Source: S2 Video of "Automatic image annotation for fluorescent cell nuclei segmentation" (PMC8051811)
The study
The authors build an automated way to label nuclei in fluorescence images (thresholding, watershed, size filtering, added noise), use the labels to train a neural network (StarDist) that outlines nuclei, and compare this with manual labelling.

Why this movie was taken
It is the tracking demonstration. The methods describe live widefield imaging of Madin-Darby Canine Kidney (MDCK) cells, 20x air objective; the caption itself does not name the cells. No experimental treatment is described; verapamil was added only to improve the stain signal. Grey/white: nuclei stained with SiR-Hoechst, a far-red DNA dye. Overlays are software output, not fluorescence: purple circles mark the centre of mass of nuclei, and coloured lines are TrackMate tracks, blue for low speed to red for high speed. Single panel, 51 frames, one every 10 min, printed clock 00:00 to 08:20 h. Scale bar 100 µm.

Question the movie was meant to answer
Can individual nuclei be detected and followed over hours with this workflow, and how fast and in which directions do they move?

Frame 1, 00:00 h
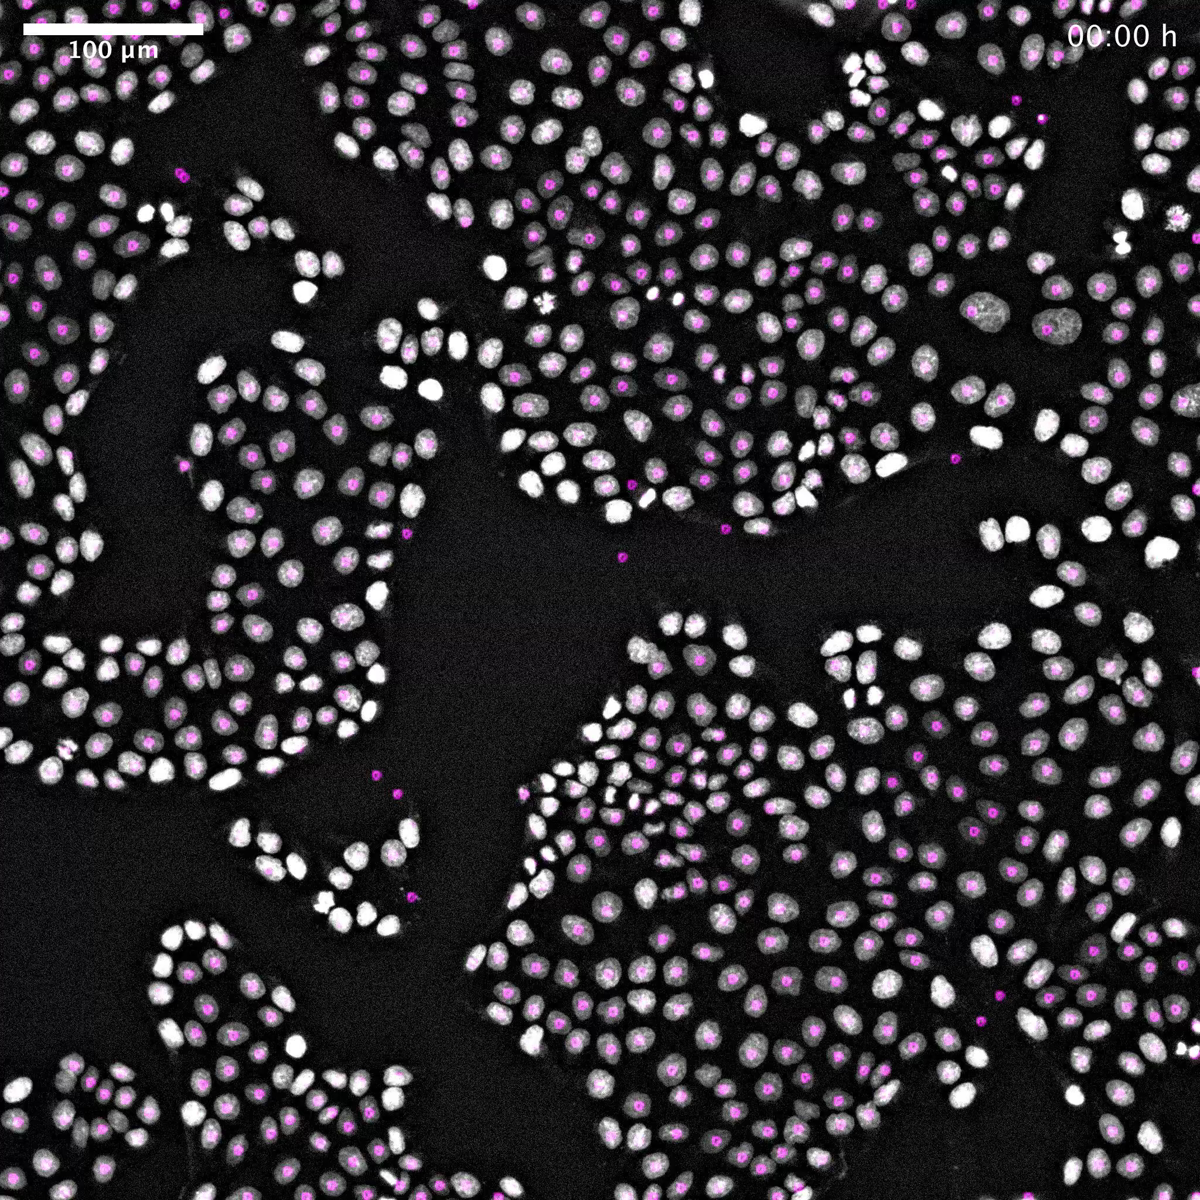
These appear to be MDCK cells, a dog kidney epithelial line. Only their DNA is visible, through SiR-Hoechst, so cell borders, cytoskeleton and lamellipodia have to be inferred. In other work, MDCK cells adhere through E-cadherin junctions, crawl on integrin-based adhesions and advance as cohesive sheets into open space, while division adds cells and crowding slows movement. Following nuclei every 10 minutes will probe that movement, with each nucleus standing in for its cell.

At the start the epithelium is subconfluent: multicellular islands, some joined by narrow bridges, border cell-free gaps that leave many cells a free edge. Density varies within islands, from tightly packed small nuclei to wider spacing. Two greatly enlarged nuclei are probably polyploid. Small, intensely stained paired bodies suggest recent or ongoing division, and clumped or fragmented ones could be mitotic or dying; one frame cannot decide.

Nuclei along the margins are generally brighter than interior ones. Edge cells may take up more dye or export less of it, since MDCK cells can pump Hoechst-type dyes out and verapamil blocks such pumps; rounder, thicker nuclei could contribute. Brightness therefore need not mean more DNA. A few centre marks lie in gaps without an obvious nucleus, so not every detection is a cell. No motion can be judged yet.

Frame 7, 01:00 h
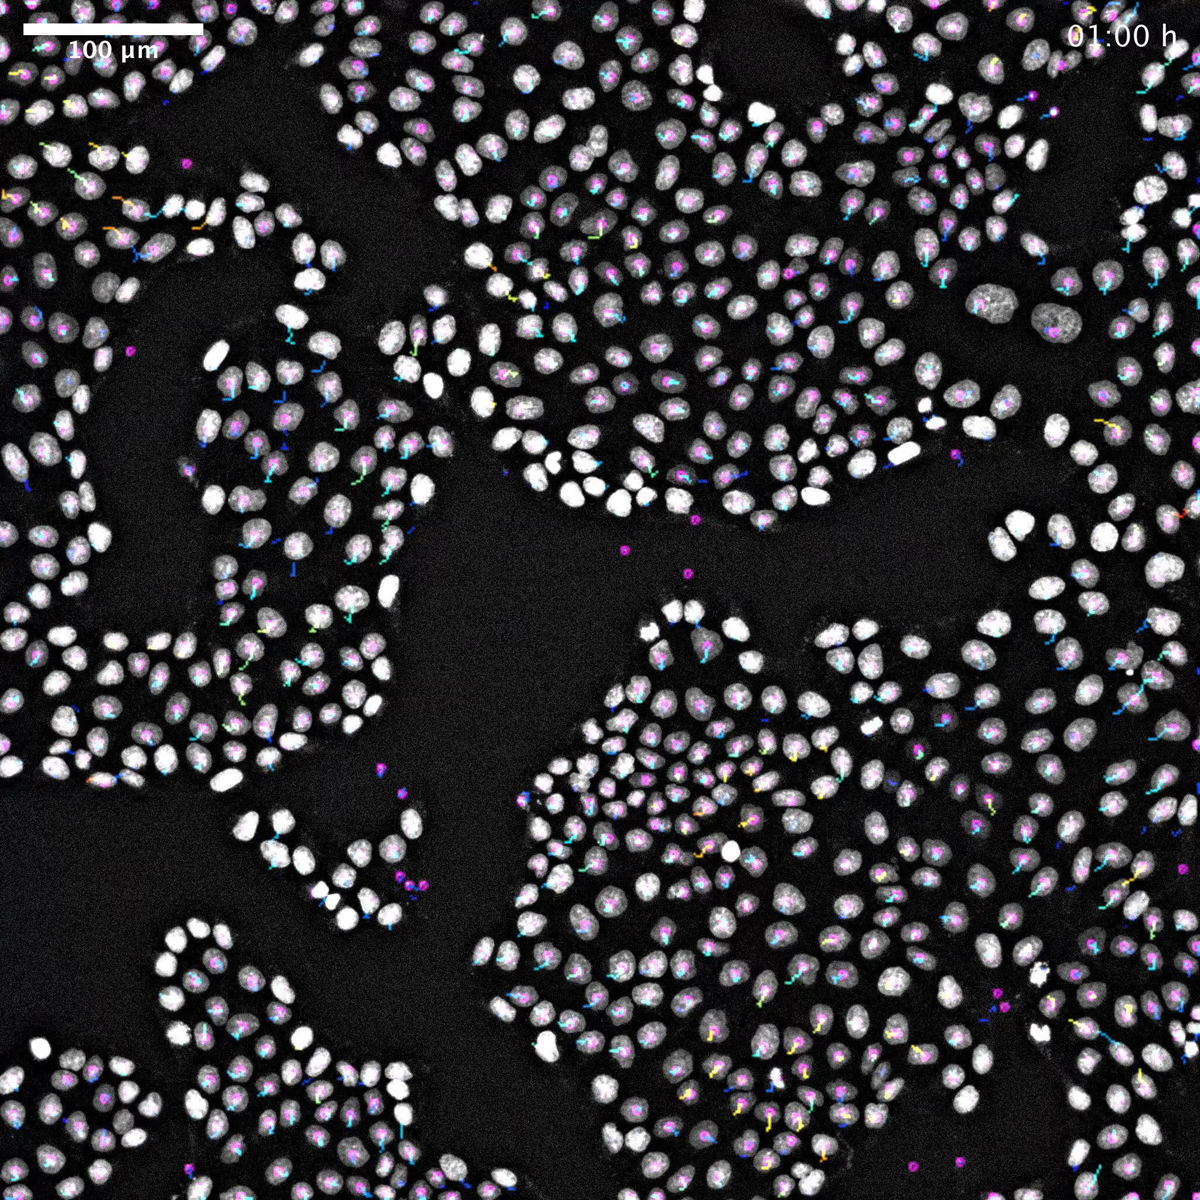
The epithelium is moving as locally coordinated groups, each with its own speed and heading. Beside the curved gap, compact nuclei at the tip of one island travel roughly 12-18 µm toward the small cluster beyond it, over and above a stage shift of about 4 µm shared by every nucleus, and spread from a clump into a row, turning a loose bridge into a nearly continuous strand. Nuclei several rows behind move about 10 µm, but their heading is turned toward the gap, so junctions may couple neighbours without imposing one direction; whether front cells pull or rear cells push cannot be told from nuclei. The island across the gap shifts about 5 µm toward the same bridge, and the two giant nuclei barely move.

Cell-free area falls by about 7%, so free edges do advance, though unevenly. A new compact pair near the giant nuclei is probably a late-stage division. At 00:50 a smooth, round, intensely stained body appears in the packed region where no nucleus had been condensing. Similar bodies show in the empty gaps for single frames at 00:30 and 00:40, so this one is probably a loose, rounded cell that settled on the layer. Marks in empty gaps appear and vanish, supporting false detections, whereas overlays are hard to see on the brightest edge nuclei, so missing marks there need not mean missed cells.

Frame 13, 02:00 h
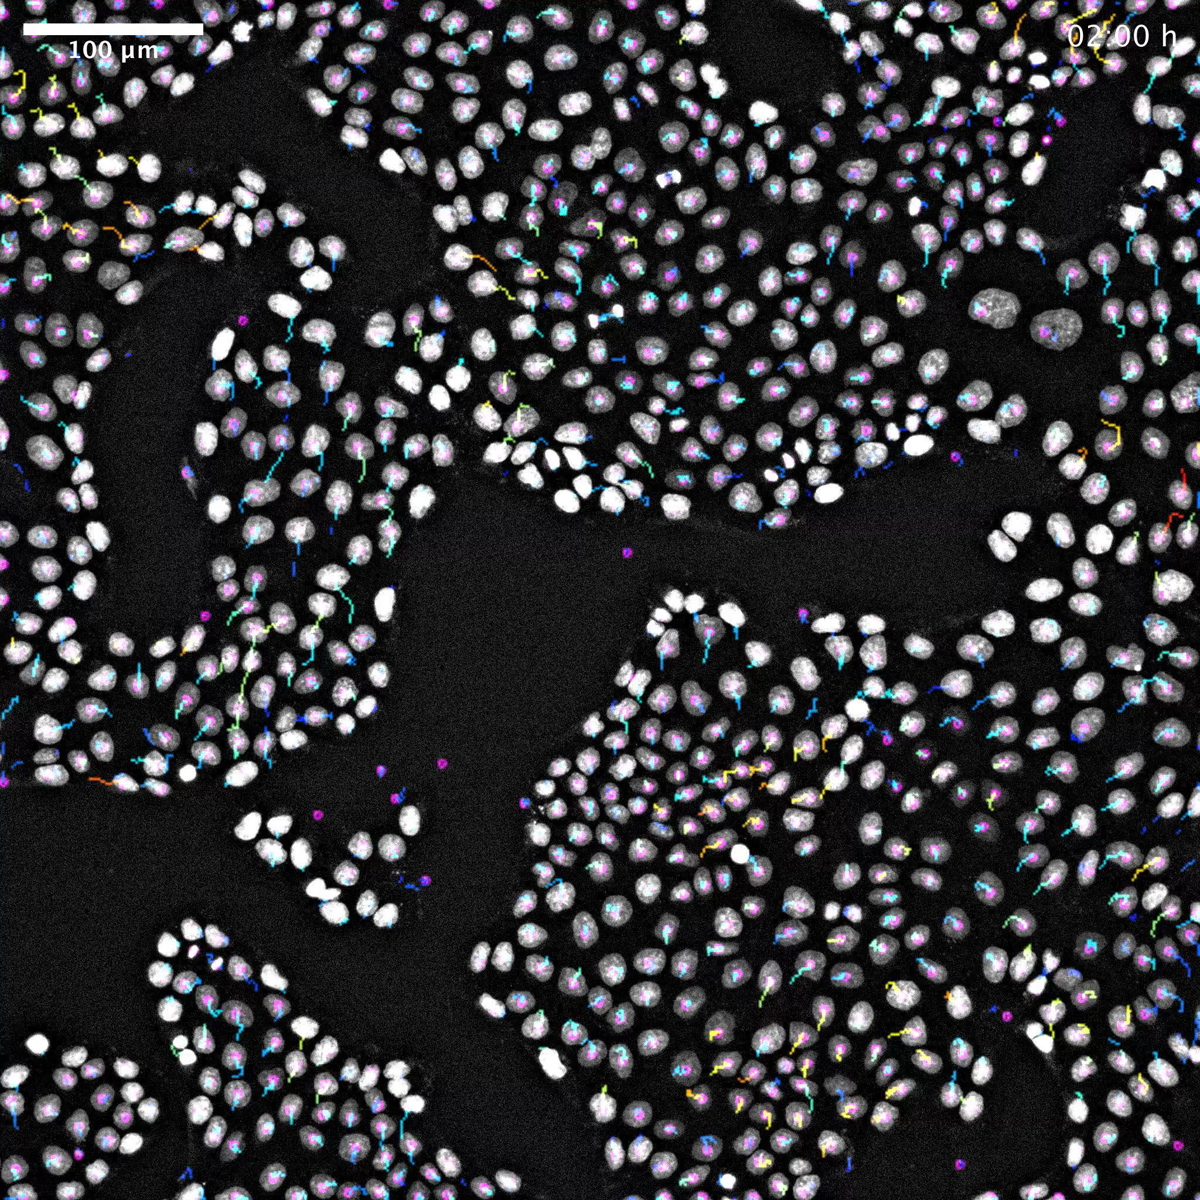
The epithelium keeps moving by local drift and dividing, and its open space shrinks by about another 7%, mostly in the upper-left and curved gaps. In the island beside the curved gap, nuclei several rows deep trail nearly parallel tracks and shift together toward the bridge and the gap beside it; those at its tip move about 6-8 µm, and some interior cells go farther. Such shared heading fits junctional coupling. In the densely packed part of the lower right island, fast tracks point mainly inward toward looser spacing, so a free edge is not needed for quick movement; pressure from crowding is one possible cause.

Several cells divide: along the lower margin of the upper island, compact chromatin gives way to small, bright, closely set nuclei, probably daughters, and fresh pairs appear in its interior. In the lower left island, one nucleus condenses into an irregular ring by 01:40, lines up as a plate at 01:50 and shows two masses by 02:00, so its chromosomes condense, align and segregate within about 20 minutes. By contrast, the smooth, round, intensely stained body in the packed region sits unchanged all hour beside and partly over a normal nucleus, as expected of a loose dead cell rather than one in mitosis.

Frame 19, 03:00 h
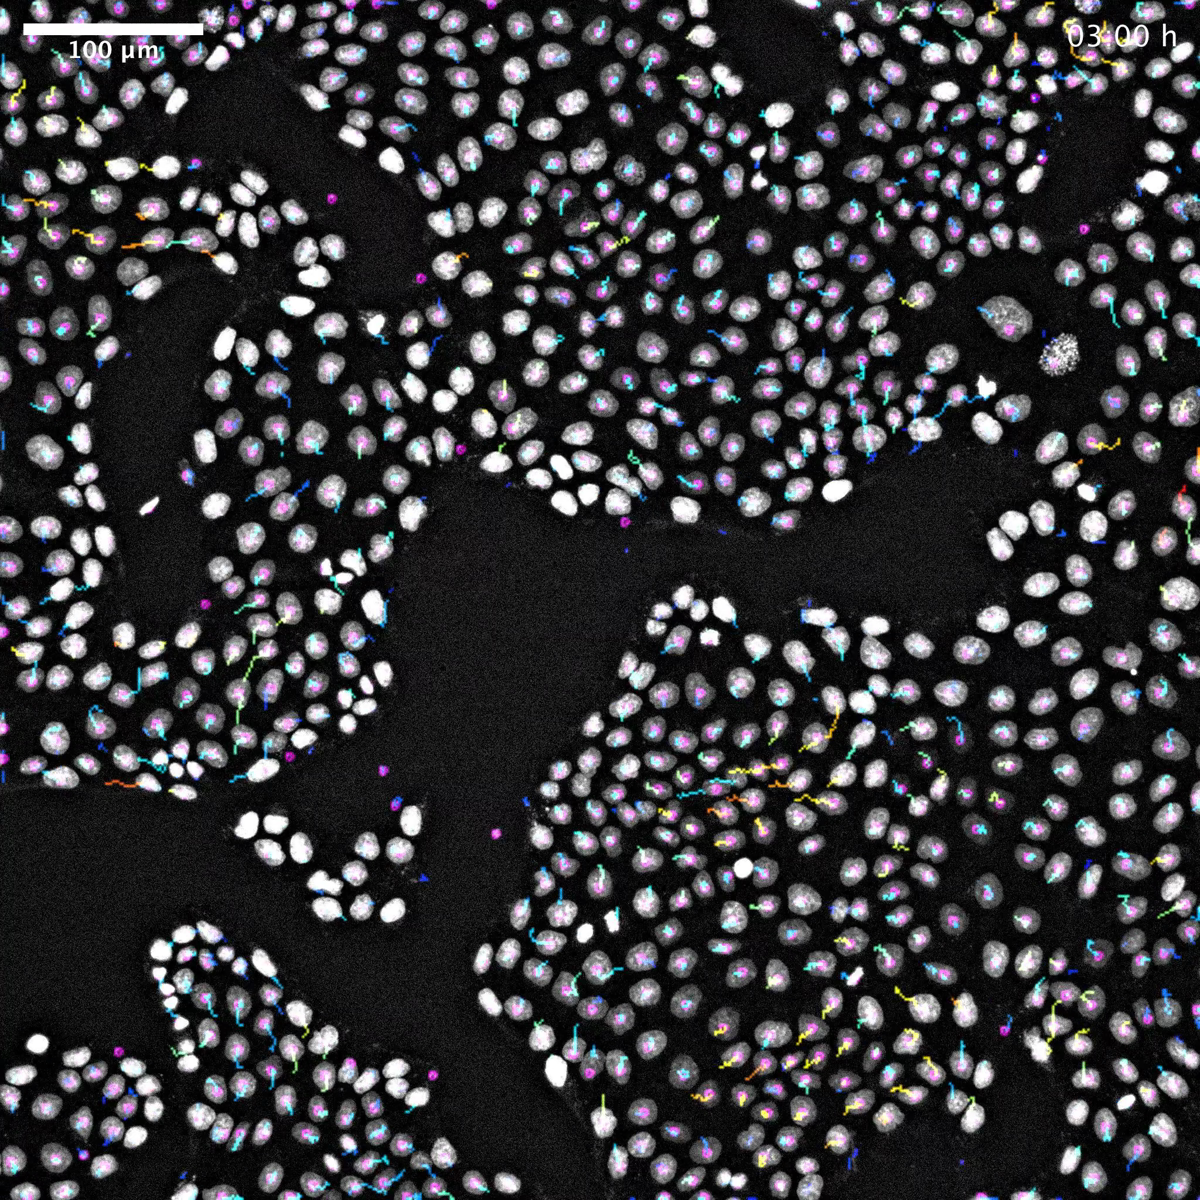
Mitosis is the clearest activity this hour, and it now includes a giant cell. Within the last 10 minutes, one of the two enlarged nuclei goes from smooth to coarsely granular, consistent with its many chromosomes condensing. It is probably entering mitosis, so its large genome has not stopped it cycling, though fragmentation during cell death is not yet excluded. A smaller cell at the end of the wide gap follows a clearer sequence: speckled chromatin at 02:40, then a compact mass by 02:50. Another, near the giants, condenses over the last 10 minutes.

Along the lower margin of the upper island, the small bright nuclei enlarge, dim and separate, supporting their identity as daughters whose chromatin is decondensing. The smooth round body in the packed region still has not changed after two hours, in keeping with a loose dead cell.

Nearby tracks continue inward, and the packed patch is loosening rather than crowding. Open space falls by a further 8% or so while the number of nuclei rises only about 2%, so the cells are spreading: new area is covered at least as fast as division fills it, and density inside the islands does not rise.

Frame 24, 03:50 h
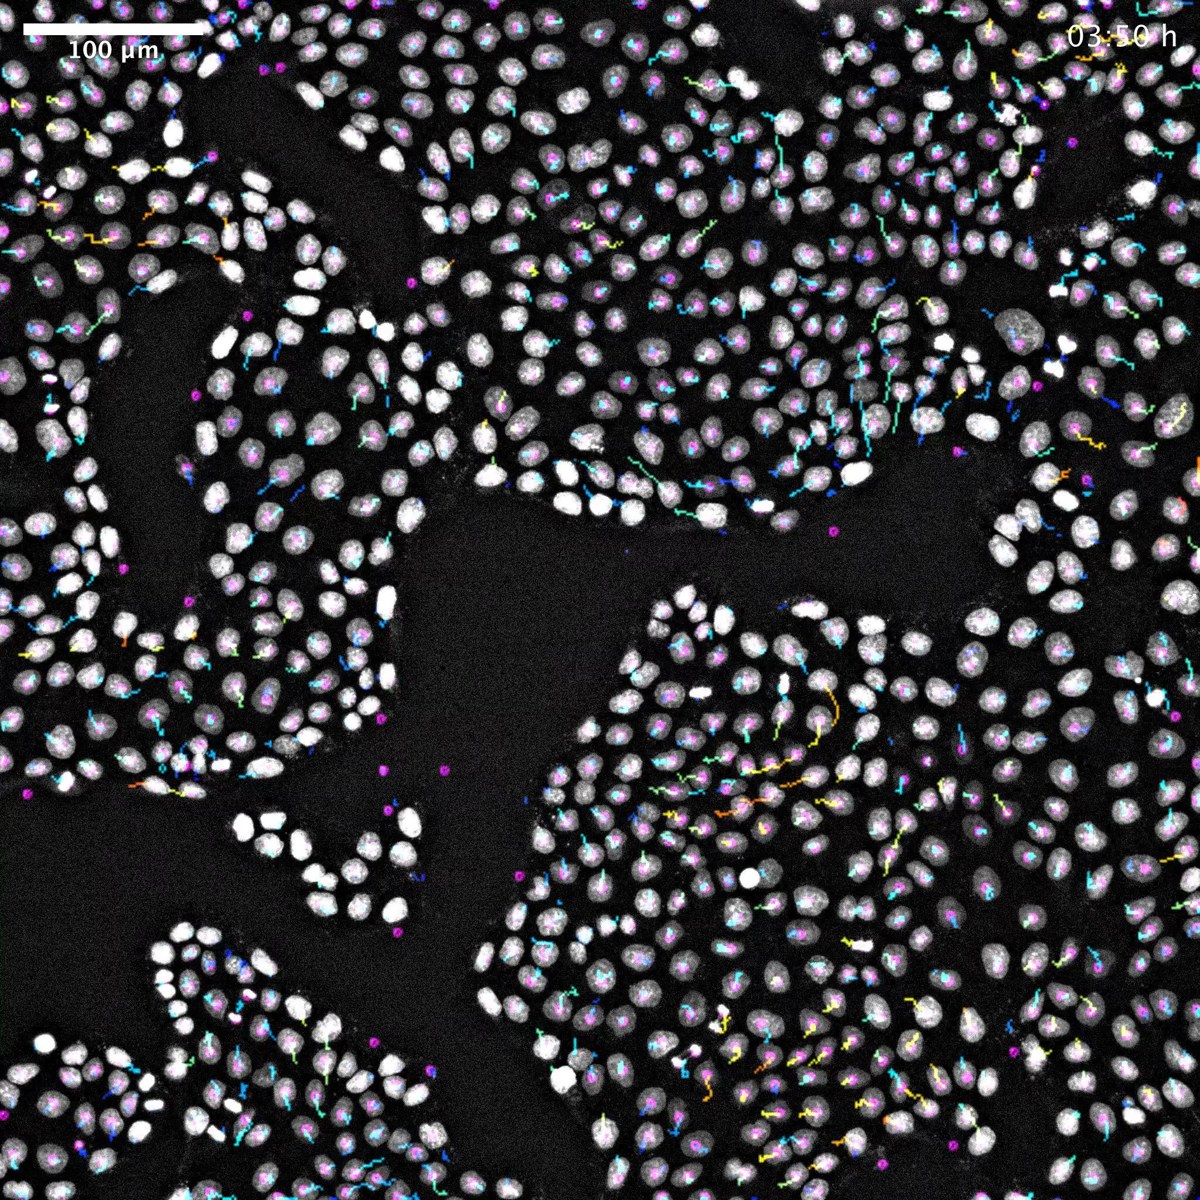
The giant cell completes chromosome segregation: its granular chromatin gathers into one compact mass by 03:10, forms a plate at 03:20-03:30, thickens and starts to split at 03:40, and by 03:50 has become two masses of similar size lying across the former plate. That order argues against death by fragmentation and points to a two-poled anaphase. In other work, polyploid cells with extra centrosomes divide either way, two-poled if the centrosomes cluster and multipolar if they do not (PMC11287020); spindles are unlabelled here.

Ordinary divisions are only a little quicker. The cell that condensed near the giants forms a plate by 03:20 and two masses by 03:30, about 40 minutes after it looked speckled, against about 50 for the giant. The condensed cell at the end of the wide gap behaves differently: from 03:20 its chromatin swells again as a single oval mass with no visible sister, perhaps a failed division. On the upper island's lower margin, another nucleus is granular at 03:40 and a plate by 03:50. The smooth round body is unchanged.

On that margin, some cells slide along the edge, while those nearer the giants move 10-15 µm away from the gap. The epithelium thus retreats locally, possibly through contraction or pulling by neighbours behind; nuclei alone cannot show which.

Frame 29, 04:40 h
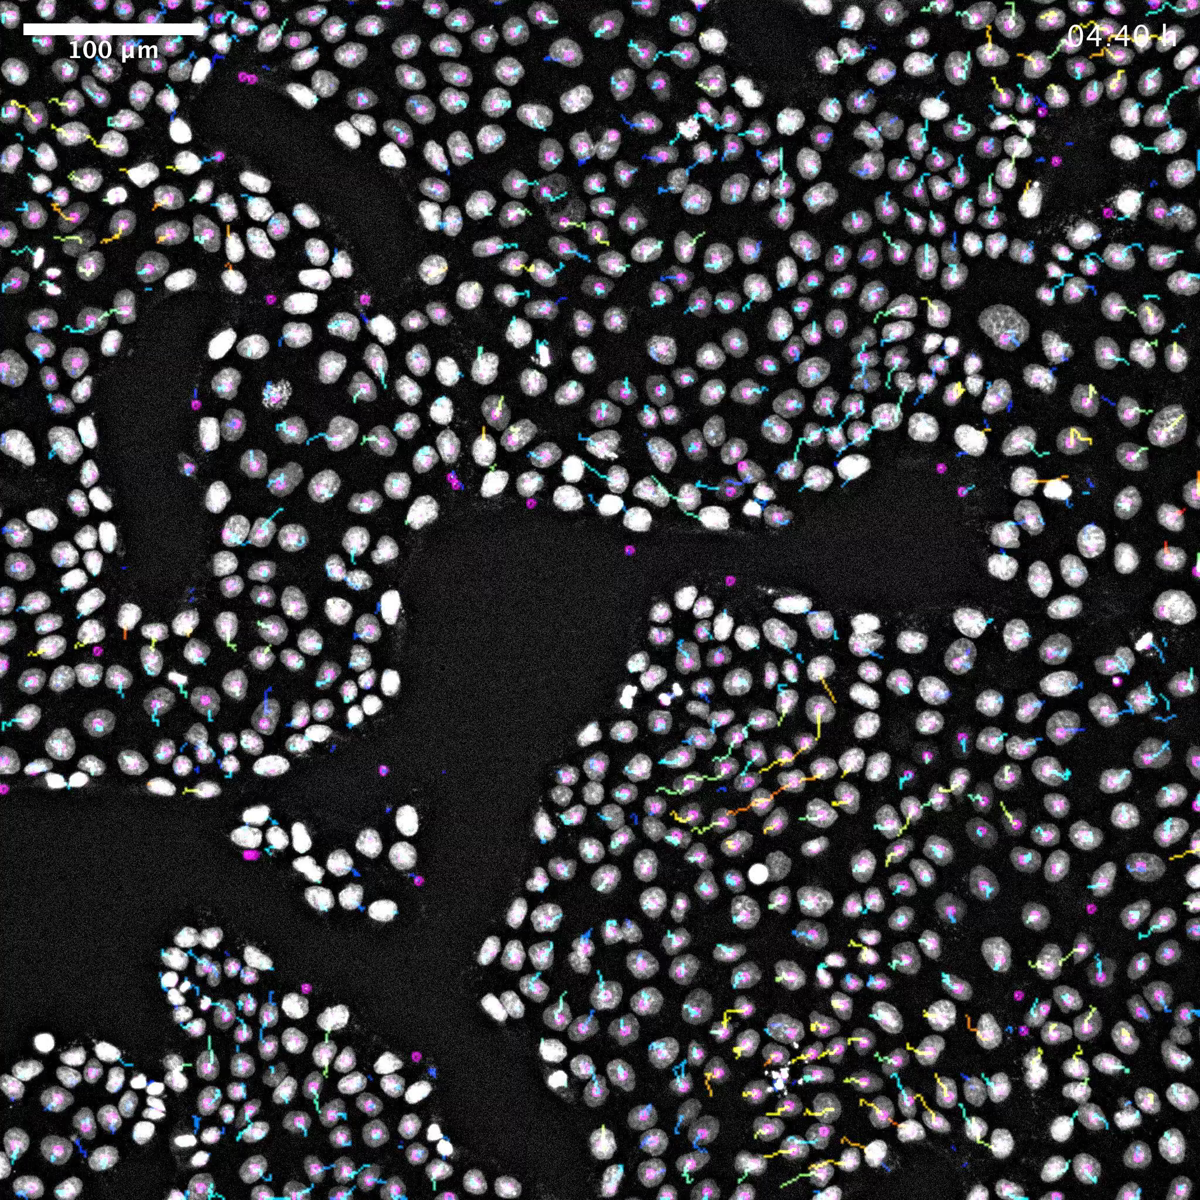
The giant cell leaves mitosis with two separate daughter nuclei. Its paired masses are equal in size at 04:00, move from about 15 to 18 µm apart by 04:40, and dim and enlarge as their chromatin decondenses. Its large genome has therefore been shared between two nuclei; whether the cytoplasm also divided cannot be seen, so a binucleate cell remains possible. The other giant nucleus has a coarser, net-like texture but has not condensed, so its entry into mitosis is uncertain. At the end of the wide gap, the smaller cell that condensed earlier remains one enlarging oval nucleus, about twice the size of fresh daughters at the same brightness, which favours exit from mitosis without division, although a hidden sister cannot be excluded.

Ordinary cells keep dividing. The plate on the upper island's lower margin splits by 04:10, about 30 minutes after it was granular, and a plate inside the lower island splits by 04:00. New rosettes and speckled nuclei elsewhere suggest further cells entering mitosis, although a bright cluster low in the packed region, scattered since 04:10, could instead be fragmenting chromatin.

The margin near the giants barely shifts now, so its retreat has stopped. Inward tracks in the packed region persist. The upper-left and curved gaps keep narrowing while the central channel changes little; the smooth round body is unchanged.

